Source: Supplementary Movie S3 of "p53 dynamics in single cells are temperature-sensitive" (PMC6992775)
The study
The authors film human A549 lung carcinoma cells carrying a fluorescent p53 reporter, with or without 10 Gy X-rays, at temperatures from 33 to 41 °C, and measure nuclear p53 in many individual cells over time.

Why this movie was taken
It belongs to a series (S1 to S10) of untreated and irradiated cells kept at one temperature for 14 h before and then during filming. The file carries no condition label. From its place in the series it is probably 35 °C, but 33 or 37 °C cannot be excluded, and whether these cells were irradiated is not known. The line expresses p53 fused to the yellow fluorescent protein mVenus, and H2B-mCerulean as a nuclear marker. Only green is evident in the frames checked, presumably p53-mVenus (brighter when there is more p53). Single panel, widefield fluorescence, 20× objective, one image every 15 min, 97 frames, about 24 h. No clock or scale bar.

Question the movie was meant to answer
Does the nuclear p53 signal in individual cells change over a day at this temperature, and if so, when and in which cells?

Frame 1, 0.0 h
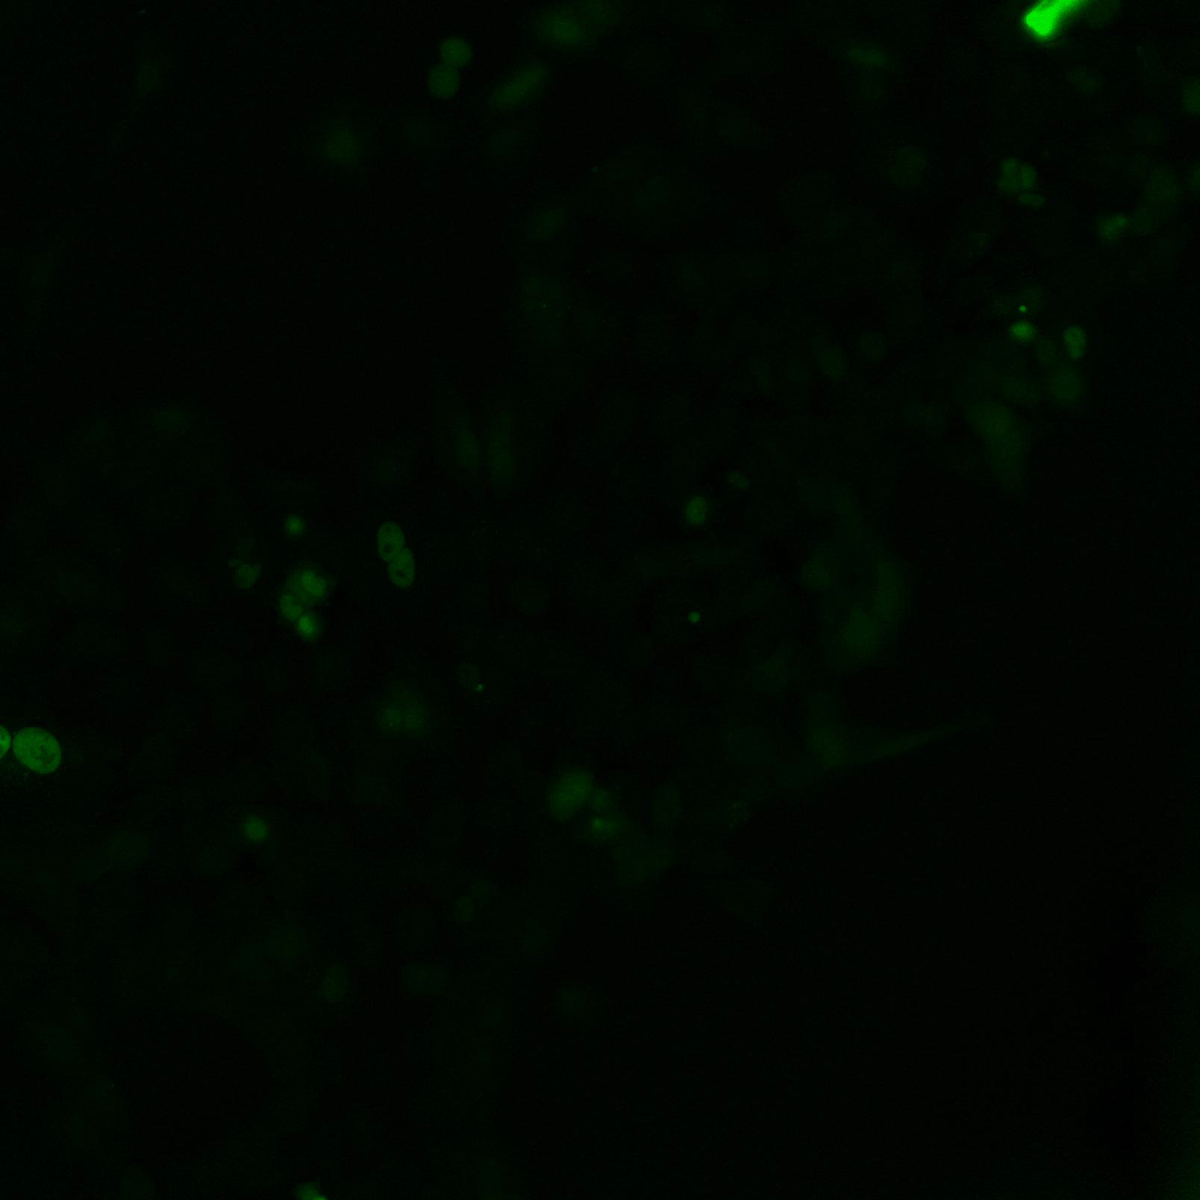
These A549 carcinoma cells carry wild-type p53, here reported by p53-mVenus, so nuclear brightness tracks the balance between p53 synthesis and destruction. In unstressed cells, MDM2 ubiquitinates p53 and sends it to the proteasome, keeping it scarce. Known from other work, DNA breaks activate ATM, which weakens this control; p53 accumulates and induces MDM2, and this delayed negative feedback can produce pulses several hours apart. Temperature could alter each step's rate, so the movie asks whether individual nuclei raise p53 over a day, and when.

At the start, most of the population holds little p53: the cell patches are barely above background, with many nuclei hardly distinguishable. A few cells are exceptions. The nuclei at one margin of the field and a touching pair near the middle carry clear p53 signal with darker holes, probably nucleoli that exclude the protein. The touching pair may be recent sister cells or one binucleate cell. Such scattered high cells fit spontaneous damage, uneven reporter expression or an early radiation response; one frame cannot separate these. Several small, compact or lobed bright bodies may be fragmented or dying cells, and the hazy whole-cell glow may include autofluorescence or out-of-focus light, so neither is secure evidence of p53 induction.

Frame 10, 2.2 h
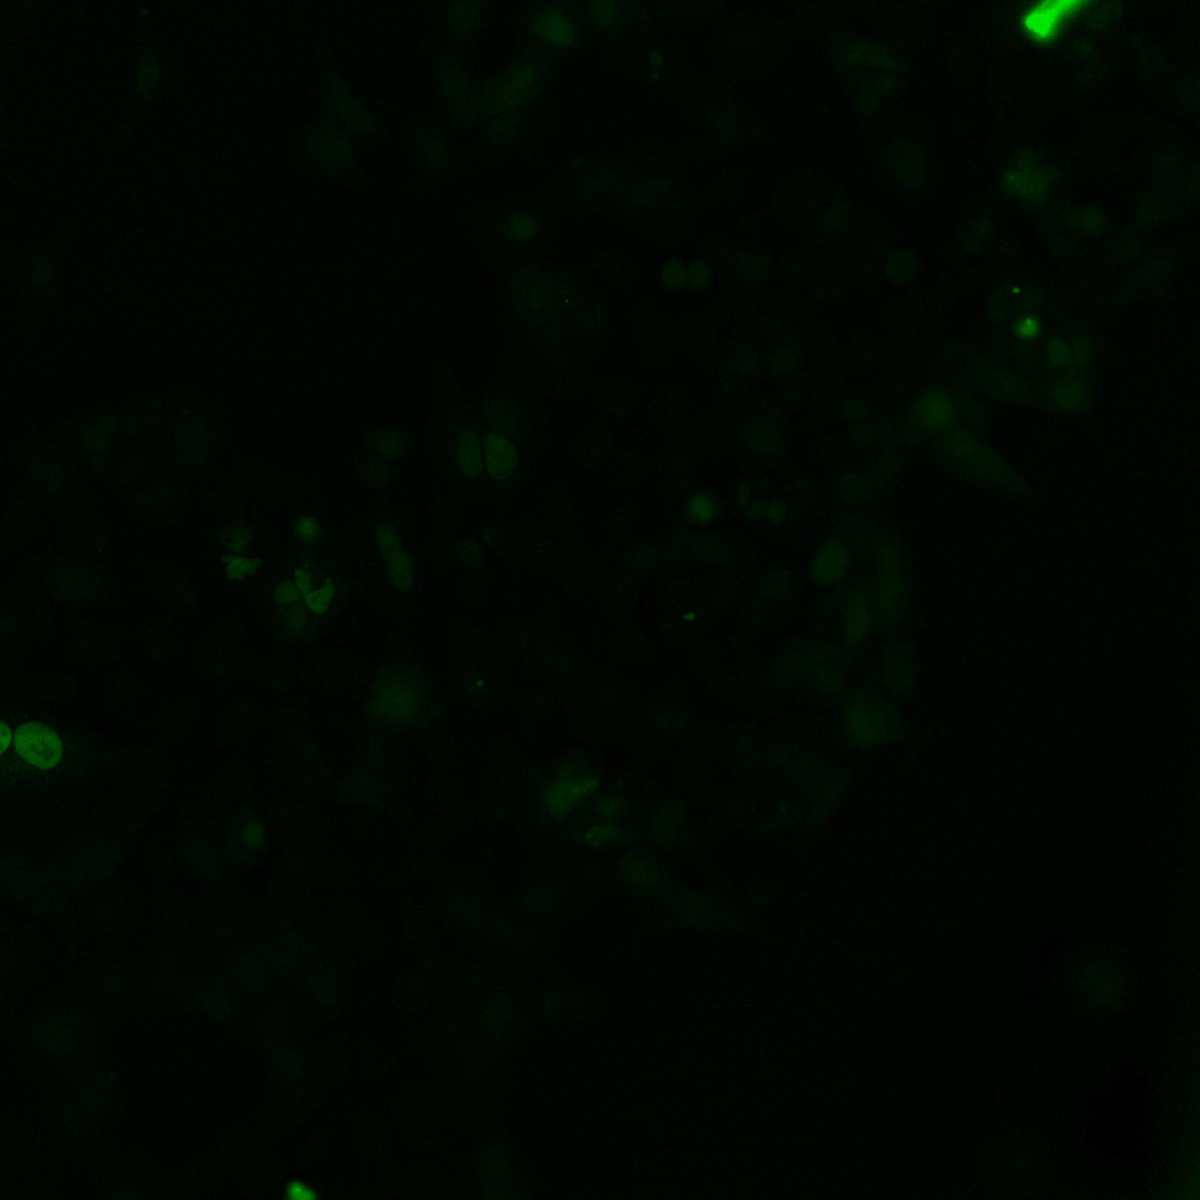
The population is still dividing, and p53 shows no general rise. Near the upper edge of the colony, one cell rounds up by 0.5 h and appears as two compact daughters at 1.0 h. Another, farther inside, is round at 2.0 h and paired at 2.2 h. The two touching round bodies at the start were therefore probably new daughters too, not dying cells. Rounding thickens a cell and can brighten it, so this glow is not p53 induction. In other work, no mitotic cells were found among normal human fibroblasts two hours after even 1 Gy (PMC2924841); these divisions lean against recent irradiation but do not exclude it.

Individual nuclei do change p53, in opposite directions. The touching pair near the middle loses nearly half its signal while its dark nucleoli stay sharp, and the cluster of four nuclei beside it, probably one multinucleate cell, starts to dim as well. Just left of that cluster, a pair of lobed nuclei brightens, its total signal up about 1.4-fold. Opposite changes in neighbours, with the marginal nucleus steady, exclude bleaching and make a shared focus drift unlikely; p53 synthesis probably leads in the lobed pair and degradation in the others.

The side-by-side pair above them becomes better defined, which focus could explain. The edge cells also move, and one long protrusion retracts.

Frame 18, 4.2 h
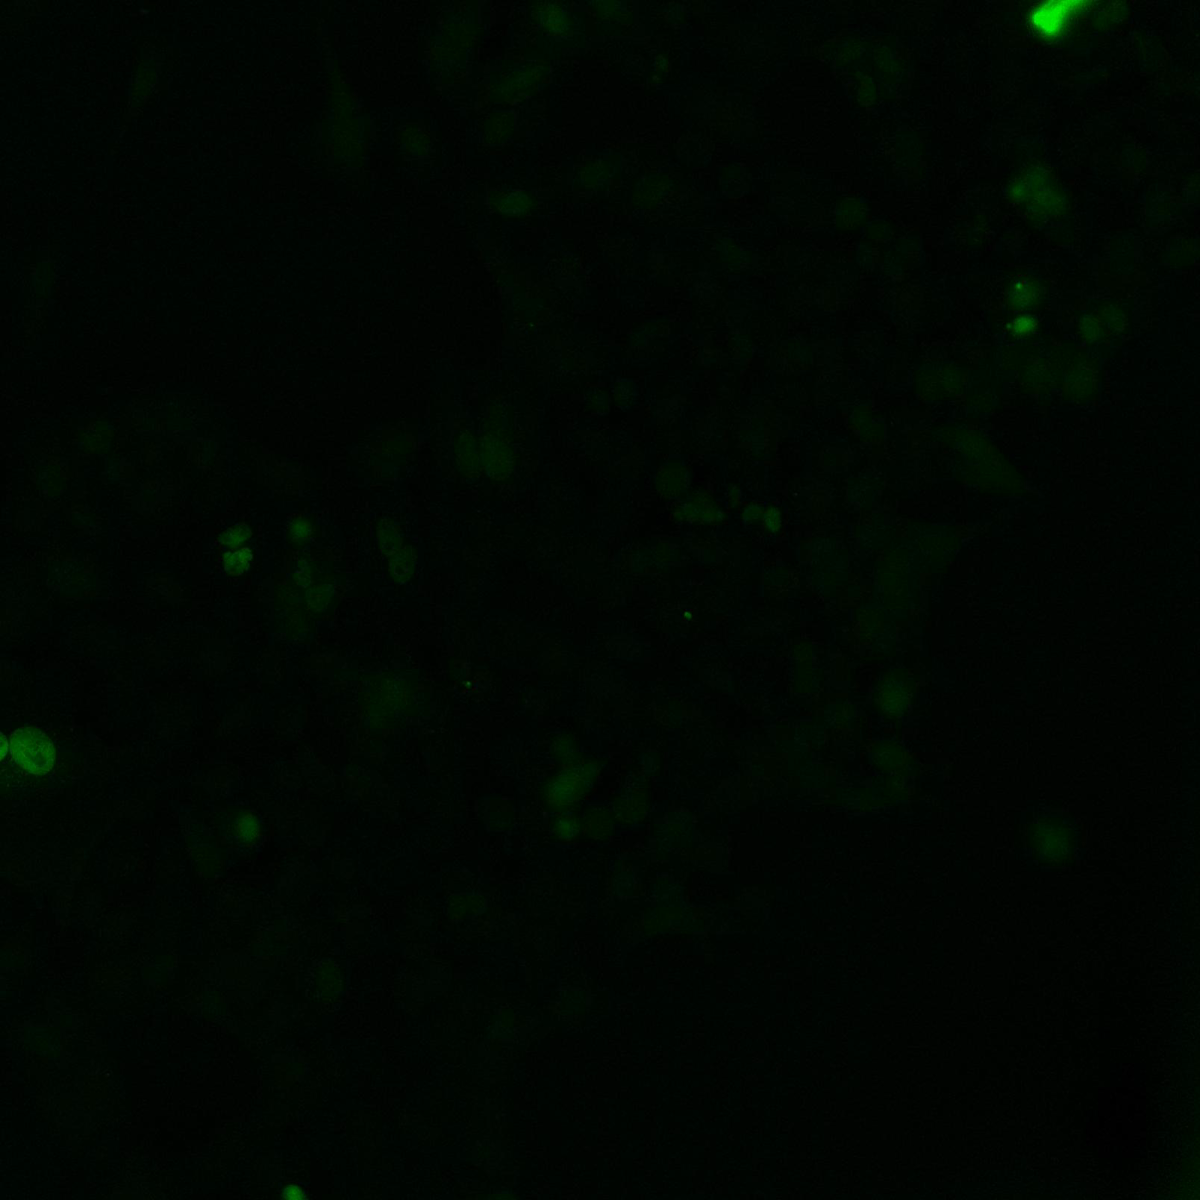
The colony keeps dividing and moving, while nuclear p53 stays low in most cells. At the lower free edge, one cell is rounded at 2.5 to 2.8 h and two bodies by 3.0 h, which have moved apart by 3.5 h, probably another division. More apparent division after 3 h leans further against a lasting damage-induced cell-cycle block, without excluding irradiation.

Farther inside, a bright cell that had been round since the start re-spreads between 3.0 and 4.0 h without visible daughters, and its nuclear signal breaks into a row of small lobes. Ordinary divisions here spend only about half an hour to an hour rounded, so this was probably a prolonged, failed mitosis that left a fragmented nucleus; early apoptosis is the alternative.

The lobed nuclear pair on the left keeps rising, now at about twice its starting signal, while the multinucleate cluster beside it has fallen to about half. This looks like p53 rising in one cell as it falls in its neighbour. The marginal nucleus still holds high p53 with dark nucleoli, so synthesis and degradation there seem nearly balanced. The side-by-side pair that had sharpened earlier now softens, and focus remains the likeliest reason.

The hazy body crossing the cell-free area is probably a loosely attached or floating cell; its changing brightness is not evidence of induction.

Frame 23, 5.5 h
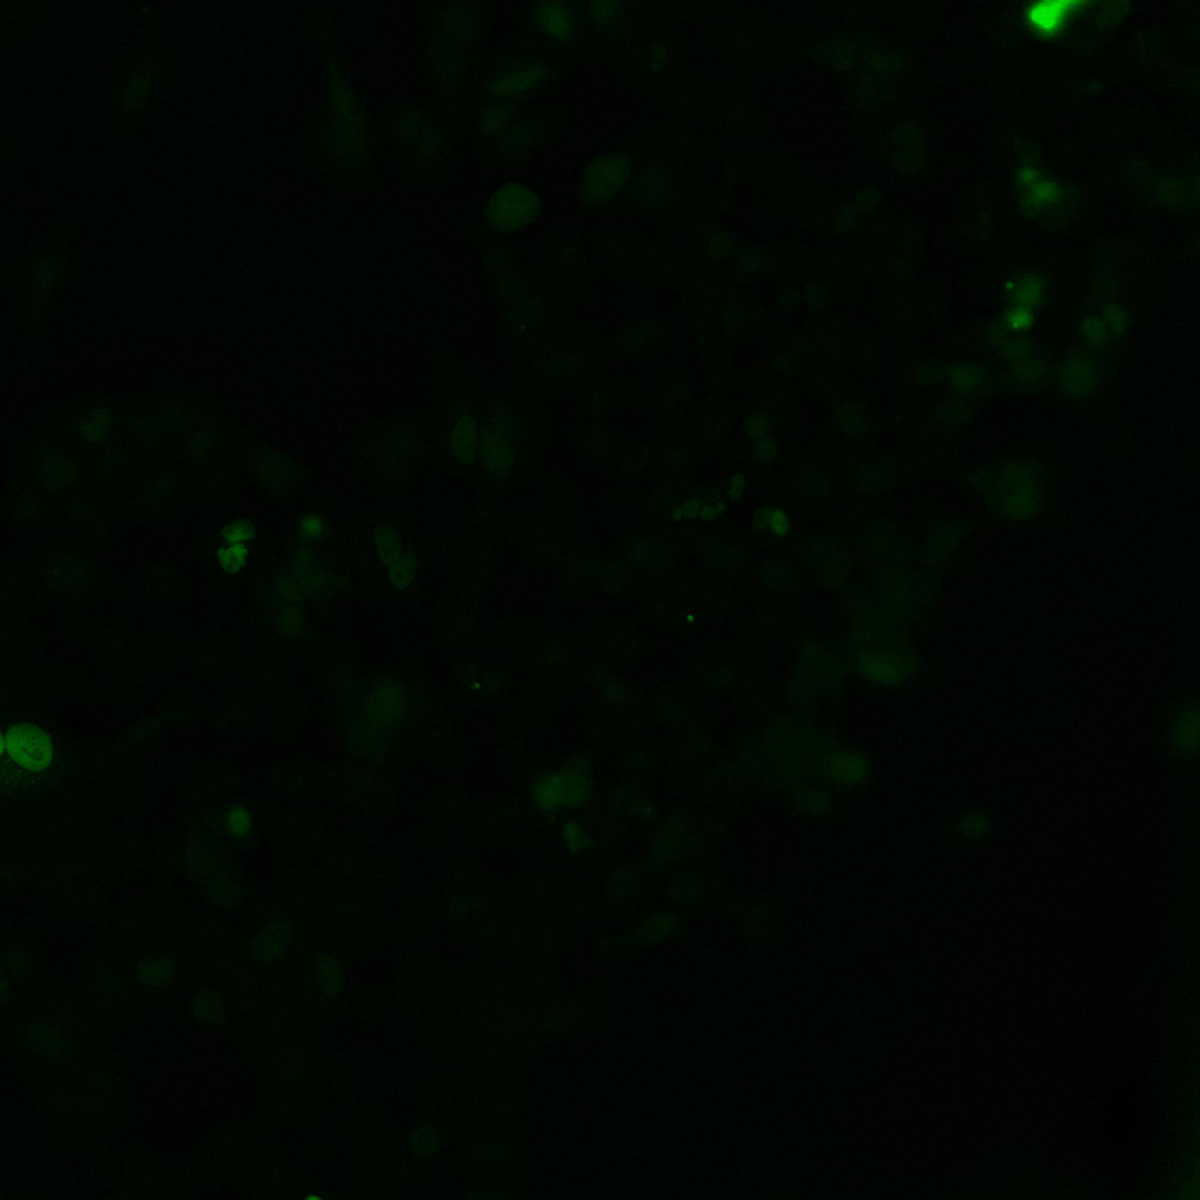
The colony keeps cycling, and p53 stays low in most nuclei. At least three more cells appear to divide: one near the upper margin and one deeper inside are round at 4.8 h and paired at 5.0 h, and a third, nearer the middle, is round at 5.0 h and paired by 5.5 h. Just before 5.5 h, a flat bright cell beside the upper cell-free area rounds up, probably entering mitosis; its larger glowing area reflects shape more than new p53. This run of divisions argues more strongly against a recent 10 Gy dose, since the G2 checkpoint should be holding cells back.

The lobed nuclear pair on the left continues its rise, to more than 2.5 times its signal at the start, with its lobes still sharply outlined. A steady climb over five hours in one cell, beside a touching pair that stays dim, fits p53 stabilisation better than focus. The marginal nucleus keeps its high p53.

Near the middle, the nucleus of the re-spread cell has resolved into a row of small beads, as a micronucleated or fragmenting nucleus would. A compact nucleus just to its right brightens over the same hours.

At the free edge, a spindle-shaped cell pulls in its tip and becomes compact, while a neighbour stretches outward and a separate body lies beyond it by 5.5 h, perhaps that cell detaching. The hazy body keeps moving away from the colony.

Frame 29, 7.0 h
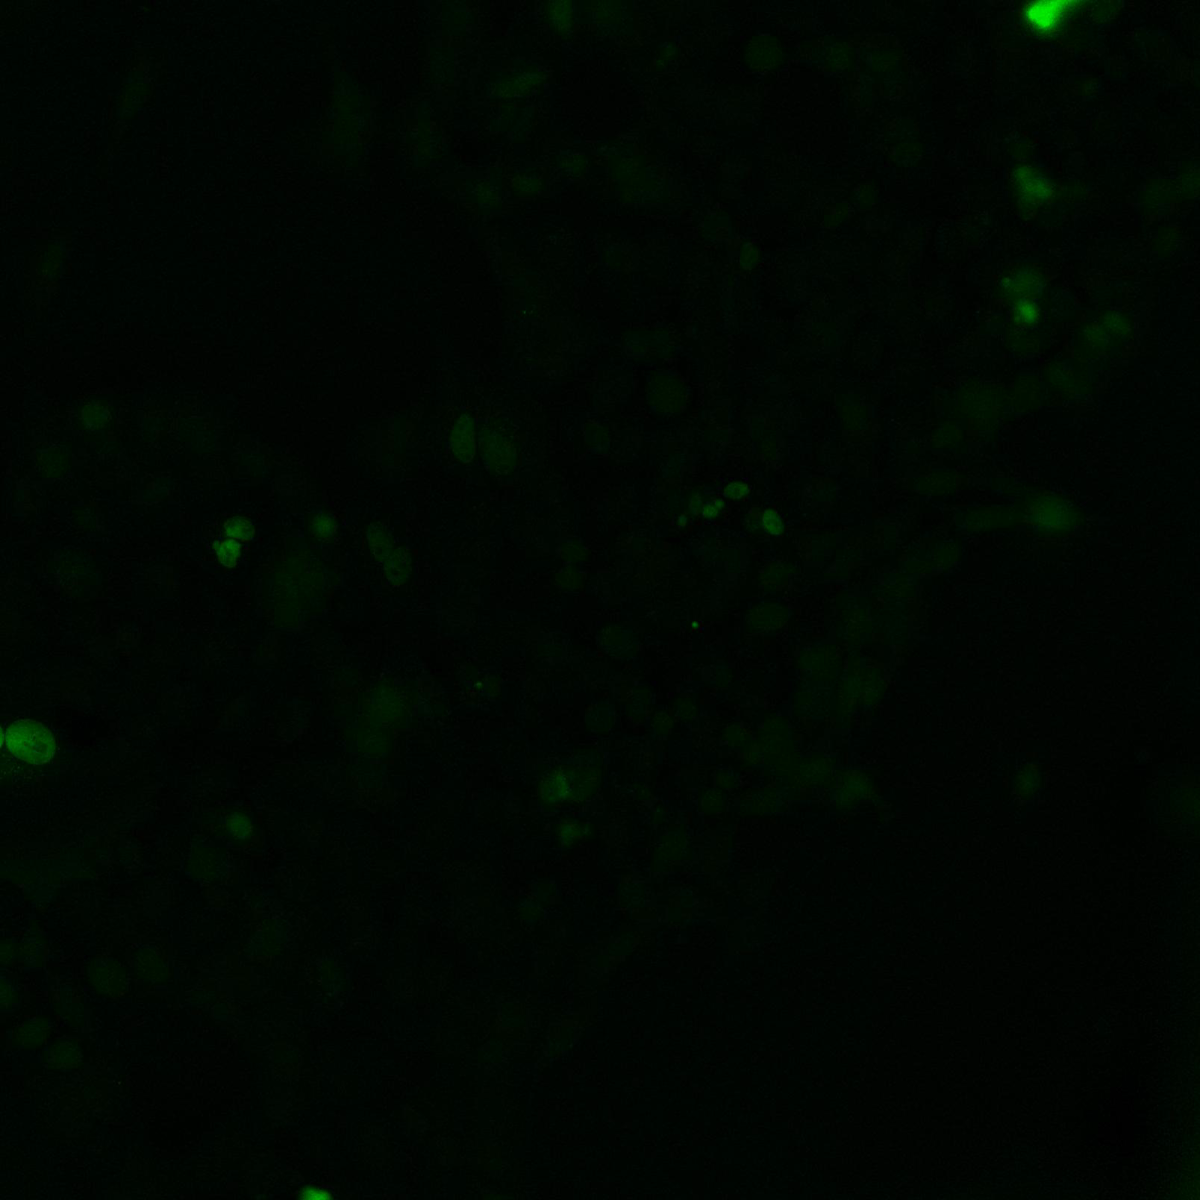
The colony is still completing mitoses, and p53 shows no population-wide rise. Beside the upper cell-free area, the cell that had rounded and its rounded neighbour both divide by 5.8 h: one has stretched out and the other is a pair. By 6.0 h their bright bodies are gone, and only faint bodies remain nearby, probably daughters flattening onto the dish. Such rapid dimming fits thick, rounded cells becoming thin better than p53 being made and then destroyed. These divisions again weigh against a recent 10 Gy dose.

One cell stands apart. The lobed nuclear pair on the left reaches almost three times its starting signal at about 6.5 h and levels off, a slow, nuclear and sustained change quite unlike the glow of rounding. This is probably a p53 rise confined to one cell, and its lobed nuclei suggest an earlier faulty division as a possible cause.

The marginal nucleus keeps its high p53. Several nuclei deeper in the colony and near the lower margin become modestly clearer, but the old side-by-side pair sharpens again too, so focus may explain those. The beaded, probably fragmented nucleus shifts and rearranges without clearing.

At the free edge, one cell moves outward while a thin tail stays attached to the colony, as in a migrating cell whose rear adhesions release slowly. The body near the lower margin brightens as more of it enters view, so this is not induction.

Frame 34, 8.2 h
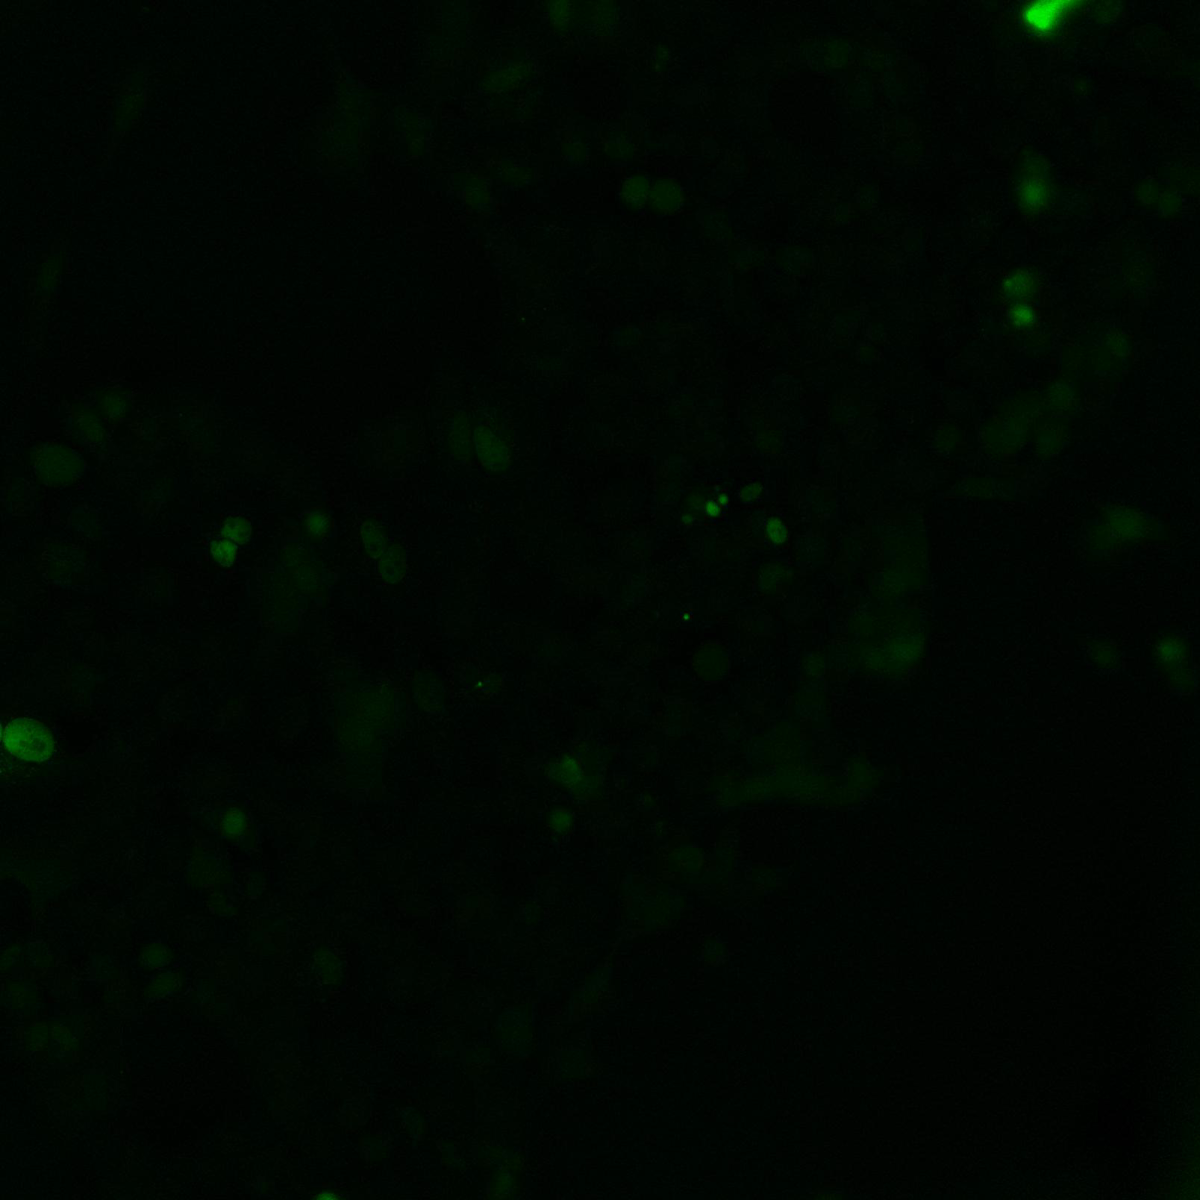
The colony keeps dividing without a shared p53 rise. Four more cells probably complete mitosis. One at the left colony border rounds by 7.5 h and forms two daughters by 7.8 h, which then move apart. One near the lower left, one below the upper margin and one at the upper right are single at 7.8 to 8.0 h and paired by 8.2 h. Such steady division makes a recent checkpoint-triggering dose still less likely. A large oval cell near the first pair may be rounding next.

The lobed nuclear pair on the left stays near its maximum until about 7.8 h and then begins to dim, so its p53 level has probably turned over. The marginal nucleus still holds high p53. In the old side-by-side pair, the two nuclei change in opposite directions: one softens while its partner brightens. A uniform focus drift would not do this, but separate shifts in cell height could, so p53 induction there is unproven. In the beaded nucleus, two beads sharpen and brighten as the material in them condenses.

At the free edge, the outward-moving cell loses its visible tail by about 7.5 h and separates, fitting rear-adhesion release. Cells behind it bulge into the open space, while a protrusion lower down extends, then retracts.

